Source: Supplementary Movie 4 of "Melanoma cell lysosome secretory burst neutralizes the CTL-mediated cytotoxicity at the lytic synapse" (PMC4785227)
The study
The authors film human melanoma cells and conventional target cells (JY, an EBV-transformed B-cell line), alone or meeting human cytotoxic T lymphocytes, to study late endosome/lysosome traffic in the target cell and its relation to T-cell killing.

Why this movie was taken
It is part of the baseline description of cells without T cells; a companion movie films JY cells the same way. Here three cells of the human metastatic melanoma line D10 sit in a chambered well with 8 µg/ml avidin-sulforhodamine (Av-SRho) in the medium. Av-SRho binds serglycin proteoglycans exposed at the cell surface when vesicles fuse with it, and can be taken up by the cell. Its signal is in pseudo colour (scale not given in the movie) over what looks like a grey transmitted-light image. Single panel, spinning-disk confocal, about 2 h; the printed clock (apparently h:min:s) runs from 00:05:00 to 01:57:00, probably one image every 2 min, with some repeated frames. Scale bar 5 µm.

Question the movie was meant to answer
Does Av-SRho signal appear on or in undisturbed D10 cells, and if so where, and does it change over time?

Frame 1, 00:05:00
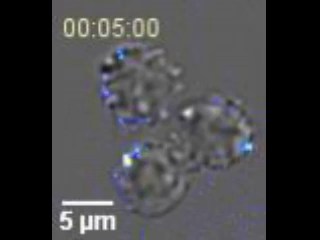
Three rounded D10 melanoma cells sit in a cluster, the right-hand one touching both others while a gap separates the upper from the lower. They rest without T cells while Av-SRho in the medium reports on the traffic of their late endosomes and lysosomes. These acidic organelles mainly degrade cargo, but in many cell types they can also fuse with the plasma membrane, releasing their contents and helping to reseal wounds (PMC4814109). Serglycin carried in such vesicles bears strongly acidic sugar chains, and basic avidin sticks to them once fusion exposes them; endocytosis can later carry the dye inward. The movie asks how much of this happens spontaneously, and where, before any killer cell attacks.

By 5 min all three cells already carry Av-SRho in discrete patches at their margins, while most of their interiors are unlabelled. The strongest patch sits on the lower cell's edge near the gap facing the upper cell; the right-hand cell has one on its outer side, and the upper cell has a spot plus weaker stretches along its rim. This suggests scattered baseline exposure. One frame cannot separate recent fusion from older bound dye, early uptake, other acidic proteoglycans, or serglycin secreted and held at the surface, as in myeloma cells (PMC3888995). By the printed bar the cells are only about 7.5 µm wide, against about 12 µm for D10 cells in companion movies, so distances given here may be too small.

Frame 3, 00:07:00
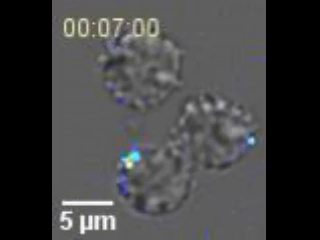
The upper D10 cell has pulled away from its neighbours, opening a clear gap beside the right-hand cell, while the other two stay attached. The upper cell's outline is now rounder, so its cortex may have contracted as weak adhesions let go, though passive drift is possible.

Av-SRho keeps its place on the two attached cells. The lower cell retains its patch near the upper cell, with an adjoining spot now apparently stronger and more label along its outer flank; the right-hand cell keeps its outer patch. Such persistence over 2 min suggests bound, clustered material that does not spread quickly through the membrane. The additions could be fresh exposure or label moving into focus. The upper cell's strongest spot has faded to weak rim signal; because the cell moved, a shift out of the focal plane is as likely as uptake or shedding.

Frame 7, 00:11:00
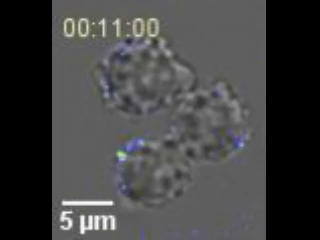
The upper D10 cell has re-established apparent contact with the right-hand cell, closing the gap between them within 4 min, so its separation was brief and need not have been a lasting loss of adhesion. It now bulges smoothly beside the contact. This is probably a bleb, where cortical pressure pushes membrane outward, or a broad protrusion; melanoma cells commonly make blebs. The right-hand cell has also changed shape, so these cells are mechanically active without any T cell.

Av-SRho has not accumulated at the renewed contact. The lower cell keeps a compact spot and weaker stretches along its free margin, the right-hand cell keeps a dimmer outer patch, and the upper cell has weak label mainly on its far rim. Label thus now lies mostly away from cell contacts, a shared bias that qualifies my earlier "no shared direction". Cortical flow may sweep bound clusters there, or tight contacts may limit avidin access. Brightness shifts could reflect focus as the cells move, so they do not establish new fusion or uptake.

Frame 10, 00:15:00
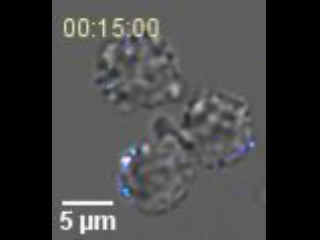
The D10 cells keep remodelling their surfaces while Av-SRho stays concentrated on their free sides. The upper cell's bulge was gone by 13 min, and a narrow gap again separates it from the right-hand cell. Such a short-lived bulge fits a bleb, withdrawn as actomyosin rebuilds beneath the membrane, and suggests that this contact is weak. By 15 min a smooth, granule-poor protrusion has appeared where the lower and right-hand cells meet, within about 2 min. It is probably another bleb, though which cell made it is unclear. It carries little or no label, so new shape change does not by itself bring visible exposure.

The lower cell keeps its strong patch, and a weaker spot farther along its outer flank has brightened, leaving a chain of label there. The right-hand cell's outer patch now forms a thin line along its edge. This continued polarity favours stable surface-associated clusters; the brighter flank could be further exposure, gathering of bound dye or a focus change.

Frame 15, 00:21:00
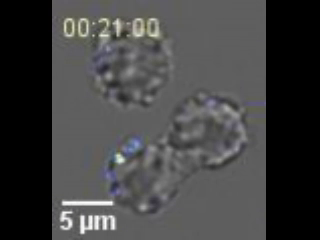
The D10 cells keep reshaping while the lower cell holds on to its Av-SRho cluster. The smooth protrusion at the junction shrank to a compact knob by 17 min and was no longer distinct by 21 min, a course of a few minutes that fits bleb retraction by a rebuilt actomyosin cortex. The lower and right-hand cells remain joined, whereas the upper cell has moved farther off and keeps weak label on its far side.

The lower cell's main spot persists throughout, and at 21 min a weaker labelled patch lies beside it, apparently just beyond the dark cell edge. This may be a small bleb carrying bound dye, or newly exposed material; a single frame cannot decide. The flank spot has dimmed, so its brightening at 15 min was not lasting accumulation. The right-hand cell's outer label is already weaker at 17 and 19 min than at 15, and has almost gone by 21 min, as the cell rounds up. Rotation or a focus shift could remove it from view, but a loss spread over several images also fits shedding, uptake or fading of the dye.

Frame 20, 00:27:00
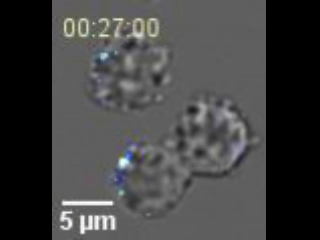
The lower D10 cell is gathering its surface Av-SRho rather than losing it. The main spot persists, while the neighbouring patch that lay beyond the cell edge at 21 min comes to lie against the margin by 25 min and close beside the main spot by 27 min, roughly 1 µm nearer. A small labelled bleb drawing back could do this, as could actin-driven clustering of bound proteoglycan. Label also continues along the outer flank, ending in a small brighter spot at 27 min. None of it clearly moves into the cell interior, so uptake is not evident.

The upper cell, now less round, shows a bright spot on its free side at 27 min, where only weaker label was seen before. This could be new exposure, or old label brought into focus as the cell reshapes; its persistence will matter. The right-hand cell stays attached and grows a small knob on its outer side by 25 min. Its outer edge shows only a faint trace of label, far below the 15 min level, so most of what it carried has not come back into view and a brief turn or focus shift no longer explains the loss well.

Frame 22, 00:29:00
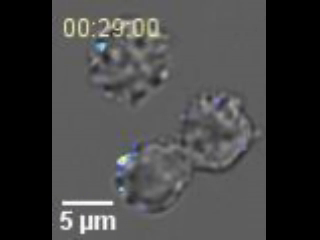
The D10 cells keep most of their Av-SRho at established surface sites while the cells move and reshape around it. The upper cell's spot is still there at 29 min, so it was more than a single-frame flicker. It lies about 1 µm farther from the other cells, but the whole cell has shifted by roughly half that distance the same way, so cell movement accounts for part of the change and local surface flow or turning for the rest. The lower cell keeps its main cluster and the small spot at the end of its flank, consistent with retained clusters.

The right-hand cell now shows a distinct patch near its upper margin and weaker label toward the upper cell, where little was visible at 27 min. Spontaneous vesicle exposure could do this within 2 min, or older label may have entered focus. The patch lies slightly inside the outline, yet label on the membrane above or below could look the same, so uptake is not established.

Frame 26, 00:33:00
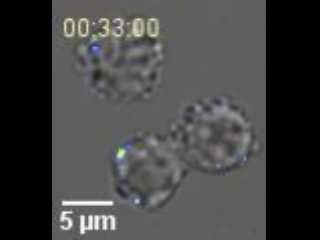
The D10 cells keep reshaping while their Av-SRho stays in a few surface clusters of varying strength. The lower cell retains its main cluster, but most of the flank label fades between 31 and 33 min as a spot brightens farther round its free margin. Weak label already lay near there, so local exposure or a focus change is likelier than the flank spot sliding about 2 µm.

The right-hand cell's upper patch is gone by 31 min, which weakens the case for lasting new exposure there. By 33 min its upper margin carries several small dark knobs, probably small blebs, with only faint label, while two small spots mark its outer edge.

The upper cell's spot dims but persists. A pale lobe now extends beyond it, so the spot sits inside the outline. Membrane bulging past a surface cluster explains this as well as early uptake would, and clear transport into the interior is still not seen.

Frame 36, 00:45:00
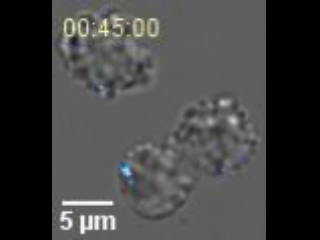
The lower D10 cell gathers its visible Av-SRho at the pole opposite its neighbour. At 35 min its free margin carries a chain of separate spots; by 45 min most visible label forms one streak there, while the rest of the margin looks bare. Cortical flow could sweep bound clusters together, but the spot farthest round the margin vanishes at 39 min, returns at 41 and is gone again by 43, so focus or cell turning explains part of the loss. The streak now slants slightly inside the outline. This could be early uptake, or surface label on a tilted membrane.

The upper cell's label appears on the far rim at 37 min, then on the margin facing the other cells at 39 and 45 min, as the cell becomes elongated and irregular. Rotation could do this, as could separate exposure, so a free-side bias need not be fixed. The right-hand cell's outer spots brighten and fade without building up, and a lobed protrusion, probably blebbing, appears near its still-attached contact at 43 min.

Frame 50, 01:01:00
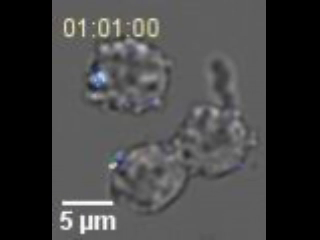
The upper D10 cell now carries the clearest gain in Av-SRho, while the lower cell keeps a shrunken form of its long-lived surface cluster. The upper cell's label is weak from 47 to 57 min apart from a dim patch toward its neighbours at 53, though part of its upper side lies hidden under the printed clock. A spot then shows on the side away from its neighbours at 59 min and is larger and brighter by 61. Spontaneous exposure of vesicle proteoglycan could do this, as could gathering of bound dye or turning of a labelled patch into focus. The spot lies slightly inside the outline, so uptake is possible but unproven.

The lower cell's streak resolves into spots along the margin by 47 min, weakening my suggestion of early uptake. Its label then compacts, and by 55 to 61 min it is about a third or less of its amount in the first ten minutes. Shedding, slow uptake or bleaching of bound dye could cause this; it is not build-up. Weak label also appears where this cell joins the right-hand one at 51 and 53 min.

The right-hand cell forms a rounded lobe at 53 min, gone by 55, which fits a bleb. By 61 min an unlabelled projection nearly 5 µm long extends from that side, absent 2 min earlier. It is probably a rapid cell protrusion, though drifting material touching the cell is possible.

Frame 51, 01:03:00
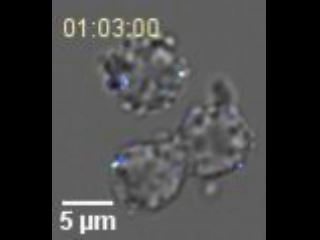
The upper D10 cell moves about 1.5 µm toward its attached neighbours and now carries Av-SRho on two opposite sides. The cluster on its far side travels with the cell, keeping nearly the same distance from the edge, so it is retained rather than clearly transported inward, although it dims. A compact bright spot with weaker label around it appears on the side facing the right-hand cell, where almost none was visible 2 min earlier. Spontaneous exposure of vesicle proteoglycan could do this, but the cell's internal texture and knobbly margin have also changed, so turning or a focus shift may have brought older label into view.

The right-hand cell's projection shortens to about half while staying joined at its base. This supports a retracting protrusion over drifting material, though tilting out of focus could also shorten it. That cell's outer-edge spot brightens slightly, and the lower cell keeps its surface cluster.

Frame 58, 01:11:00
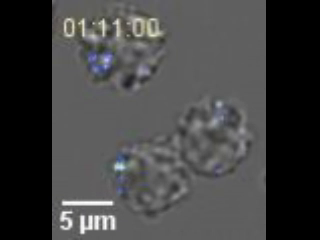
The upper D10 cell loses its grip on the cluster and moves about 3.5 µm away, reshaping as it goes. Its spot facing the right-hand cell is gone by 65 min as another appears on its lower margin, so neither site shows lasting new exposure. A turning cell could do this, as could separate brief exposures. By 71 min a group of Av-SRho spots about 2.5 µm across fills a lobe where only a small spot showed 2 min earlier. This could be a folded or tilted patch of labelled membrane, a burst of exposure, or dye in endosomes; its position inside the outline alone cannot decide.

The right-hand cell's projection shortens while still joined at its base and is gone by 69 min, as a retracting protrusion would be, although loose bodies also drift nearby. Label appears at its base at 67 min, is hardly visible at 69, and shows nearby at 71, possibly membrane gathered by the retraction.

The lower cell's cluster persists, brightening only briefly, with a chain of spots along its free margin by 71 min. Faint specks further in could be early uptake, but need to persist.

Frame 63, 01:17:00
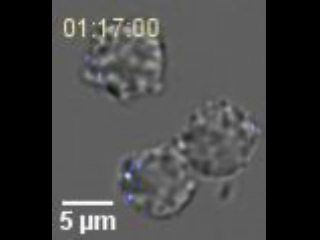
The D10 cells still redistribute their Av-SRho much faster than they build it up. In the upper cell, the clustered spots give way to a band along the far margin at 73 min. By 75 min an arc curves in from that margin and a bright patch marks the opposite lower corner, yet by 77 min only weak label remains. Such a rapid rise and fall argues against lasting exposure. Labelled membrane turning or folding through focus could produce it, but the cell's interior changes too much between images for turning to be followed. The arc could include endosomes, but it does not persist.

The right-hand cell's lower-margin spot becomes a short streak by 75 min, then disappears as label shows on its outer edge, through turning or separate exposure.

The lower cell keeps its labelled pole, but the compact cluster opens into dimmer, separate spots by 77 min. Some lie inside the margin, so uptake or tilted membrane remains possible. A loose dark body now drifts past the right-hand cell, so drifting material remains a possible explanation of its former projection.

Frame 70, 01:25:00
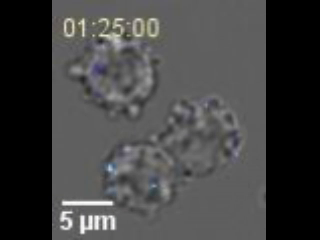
The lower D10 cell now gives the strongest hint so far of internal Av-SRho. Its pole cluster brightens again at 01:19 and 01:21, so the dimming at 01:17 was not lasting loss. By 01:25 the remaining pole spots are smaller, and a new spot lies nearly 5 µm away, about 2 µm inside the side near the right-hand cell. An endosome moving along microtubules could cover that distance in 2 min, but dye on the membrane above or below could look the same. One frame cannot decide.

The upper cell's label keeps changing place, from a bright patch inside the far margin at 01:19 to spots along its lower margin at 01:23, then dim patches at 01:25. This is redistribution rather than build-up, whether by turning or by brief exposures. It rounds up as a knob, probably a bleb, appears on its far side within 2 min.

The right-hand cell's outer label, missing at 01:19, returns by 01:21; by 01:25 weak patches also dot its upper margin, perhaps exposure or a focus shift.

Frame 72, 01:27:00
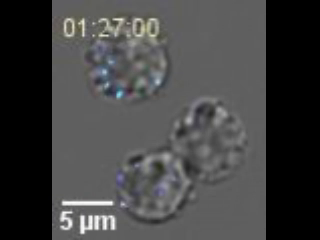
The upper D10 cell shows a sudden multi-spot gain in Av-SRho. Where only dim patches lay 2 min earlier, about six spots now dot its far and lower sides, with another on the side toward the right-hand cell. A burst of vesicle exposure could do this without a T cell. However, the cell has shifted about 1 µm and lost its rounded shape with surface knobs, so labelled membrane may instead have turned into focus. Several spots lie inside the margin and could also be endosomes. The disappearance of the knobs fits rapid bleb retraction.

The lower cell keeps its inner spot, dimmer but moving roughly with the cell and the pole spots. This makes a single-frame flicker unlikely and modestly supports uptake, though label on overlying membrane would travel the same way.

The right-hand cell, still attached, loses nearly all its outer and upper label as it rounds up, so last frame's upper patches give little support for lasting exposure.

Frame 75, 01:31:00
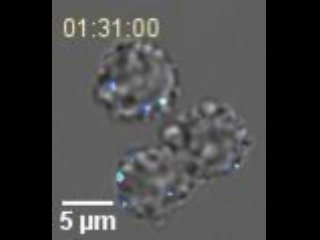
The upper D10 cell thins out its many Av-SRho spots instead of building on them. Several spots fade by 01:29, and as the cell moves about 1.5 µm toward its neighbours by 01:31, three main spots remain on the far, lower and neighbour-facing sides. Some clusters thus persist while others leave view, which does not look like a sustained burst of exposure.

The lower cell gives a further hint of uptake. Its inner spot brightens at 01:29, then lies almost 1 µm nearer the right-hand cell by 01:31, while the pole spots barely shift, so it no longer travels with them. An endosome could move so, but local flow of overlying membrane still could too. One pole spot also brightens by 01:29 and lasts, through gathering, exposure or focus.

The right-hand cell regains outer label. A smooth, unlabelled lobe about 2 µm wide, probably a bleb, appears by its contact with the lower cell within 2 min.

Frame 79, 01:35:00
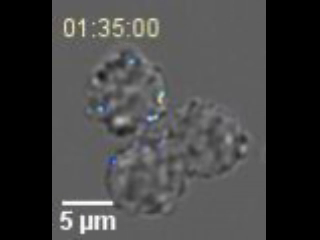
The upper D10 cell carries its Av-SRho back into contact with both neighbours. At 01:33 it rounds up and a thin labelled arc lines its side toward the right-hand cell. By 01:35, after the cell moves about 1.5 µm nearer the lower cell, a short streak remains on that rim, with spots at its top, far side and beside the renewed contact. Label following the rim for two frames favours surface-bound clusters; gathering or fresh exposure could both contribute. Faint label also appears where the cells meet, so contacts do not strictly exclude it.

The lower cell smooths its outline and concentrates its pole label into one bright spot at 01:33, but only a dimmer spot remains by 01:35. Its inner spot fades, then disappears, so the evidence for uptake does not grow; an endosome leaving focus and overlying membrane moving away are equally possible.

The lobe at the lower and right-hand cells' contact is gone by 01:33, as expected of a bleb. The right-hand cell forms knobs, then loses them and nearly all its label by 01:35, through turning, focus or loss.

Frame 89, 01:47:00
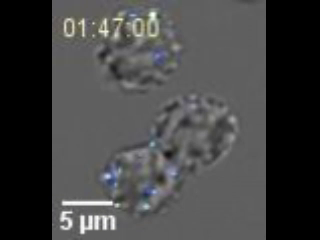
The lower D10 cell keeps its labelled pole through another round of reshaping, while Av-SRho spreads to other parts of its margin. Its pole cluster brightens at 01:37, and at 01:39 spots also line its lower margin, with faint label on its side toward the upper cell. The pole dims at 01:41 as the cell becomes smooth and round, and is strong again by 01:43, so that dimming, like the one at 01:35, was not lasting loss. By 01:47 the outline is irregular; spots lie again near the lower margin, and now also near the right-hand cell and where the two cells meet. Fresh exposure, endosomes or labelled membrane moving into focus could each contribute. The junctional spot follows a faintly labelled dark knob there at 01:45, perhaps a bleb carrying bound dye, and again shows that contacts do not exclude label.

The upper cell separates by 01:37, touches the right-hand cell around 01:41 and 01:45, then moves about 2 µm away by 01:47, so its adhesion stays weak. Its label shifts from the neighbour-facing to the far rim, as turning would produce. The right-hand cell stays attached, with only faint, changing label.

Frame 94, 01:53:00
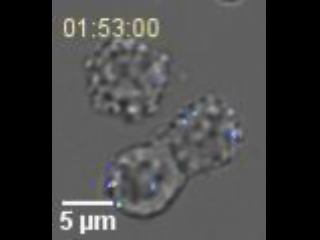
The right-hand D10 cell holds an Av-SRho spot through three images in a row, while the upper cell loses most of its visible label. The upper cell moves about 3.5 µm into contact by 01:49, when a bright spot marks the right-hand cell beside that contact. This spot survives separation and lies there still at 01:53, joined by a bright outer-edge patch. Since weak label lay on that cell's upper margin at 01:47, gathering or turning could explain it, as could fresh exposure.

The upper cell withdraws by 01:51 with rounded knobs, probably blebs, and a labelled spot sits free in the gap. It may be shed membrane, or label displaced because the cell moved between the two exposures; it is gone by 01:53. The cell is then knobbly all over with one weak patch, so turning, focus and shedding all remain possible.

The lower cell smooths and keeps its pole label, now weaker. Label inside its outline at 01:49 and again at 01:53, but not clearly between, leaves uptake unresolved.

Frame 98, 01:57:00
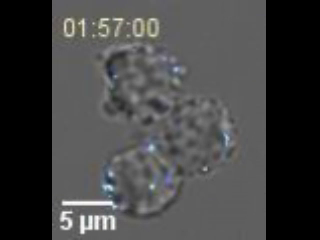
The lower D10 cell now gives the best evidence for internal Av-SRho. Its inner spot stays in nearly the same place at 01:53, 01:55 and 01:57, joined from 01:55 by a second near the right-hand cell. Retained endosomes fit this persistence, though label on membrane above or below still could too. Its pole label brightens again, and a bright spot appears by 01:57 at the junction, where an unlabelled knob sat 2 min earlier; local exposure or turning could produce it.

The upper cell regains spots on its far and lower sides at 01:55, then touches the right-hand cell by 01:57 with label mainly on another free margin, as turning would give. The right-hand cell keeps its outer patch, but the spot beside the earlier contact has faded.

Over nearly 2 h, undisturbed cells thus show patchy, mostly marginal label that is redistributed within minutes. It does not build up: the lower cell's label falls to roughly a third of its early level by the second hour, the right-hand cell's falls after 15 min and stays low, and the upper cell's dips and recovers. Some spontaneous exposure is likely, but its rate cannot be read here.

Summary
D10 melanoma cells can expose serglycin at their surface when late endosomes or lysosomes fuse with the plasma membrane. Av-SRho binds the exposed proteoglycan and may then be carried inward. All three cells already bear patchy, mostly marginal label at 00:05, so some of it was acquired before the movie begins.

The lower cell keeps a labelled pole facing away from the right-hand cell for nearly two hours. That label clusters, disperses and changes brightness, but overall it falls to roughly a third of its early level by about 00:45 to 01:15 and stays there. The right-hand cell's outer label drops after 00:15 and returns only weakly and briefly. The upper cell's label changes most: it dips toward 01:00, then recovers, with spots on opposite sides at 01:03 and about six at 01:27 that thin to three main ones by 01:31.

Meanwhile the cells form short-lived lobes and knobs, probably blebs. The lower and right-hand cells stay attached, while the upper cell repeatedly touches and leaves. Turning or a focus shift may bring label in and out of view, but the cells' interiors change too much between images to follow a turn. Inner spots in the lower cell from 01:53 to 01:57 may be endosomes.

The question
The movie answers most of it. It clearly shows Av-SRho on or in undisturbed D10 cells, mainly as spots and short streaks at their margins, at 00:05, 00:27 and 01:57. The signal changes within minutes in position and brightness, as at 01:03 and 01:27, and no cell accumulates it. The fall in two cells could be shedding, uptake or bleaching of bound dye. Background signal also falls in the first ten minutes, but the lower cell's label keeps falling afterwards, and the upper cell's recovery argues against uniform fading.

Internal label is only suggested, best at 01:53 to 01:57, because one optical plane cannot exclude membrane above or below. The movie does not separate new vesicle fusion from older bound dye, turning or focus change, nor does it show that serglycin is the molecule bound. Serglycin secreted by tumour cells can also be held at the surface (PMC3888995). Three cells give no reliable exposure rate. In the companion movies, a peptide-pulsed D10 cell (Movie 6) also has a few spots before attack, then gains label at the T-cell contact and around its edge within minutes, a build-up absent here. Distances follow the printed bar, by which the cells are about 7.5 µm wide against about 12 µm in those movies, so they may be too small.

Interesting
The lower cell keeps its labelled pole about 130° from its contact with its neighbour, staying within a band of about 45° in most images. So steady a position means it turns little in the image plane relative to its neighbour. Cortical flow may cap bound proteoglycan there, or vesicles may fuse there preferentially. I am confident of the persistence, not of the cause. Volume imaging with a pH-sensitive lysosomal fusion reporter, with and without actomyosin inhibitors, would separate these.

Large surface changes often carry little label, such as the smooth lobes at 00:15 and 01:31. Blebbing may use existing membrane rather than lysosomal membrane. I am moderately sure that shape change and visible exposure can be uncoupled; faint label could be missed. Actin and membrane reporters filmed with Av-SRho would test it.

The lower and right-hand cells stay joined while the upper cell's contacts fail repeatedly. Adhesion may differ, or the joined pair may be recent sisters. The contrast is clear, the explanation a guess. Lineage tracking, cadherin staining and adhesion blockade would help.

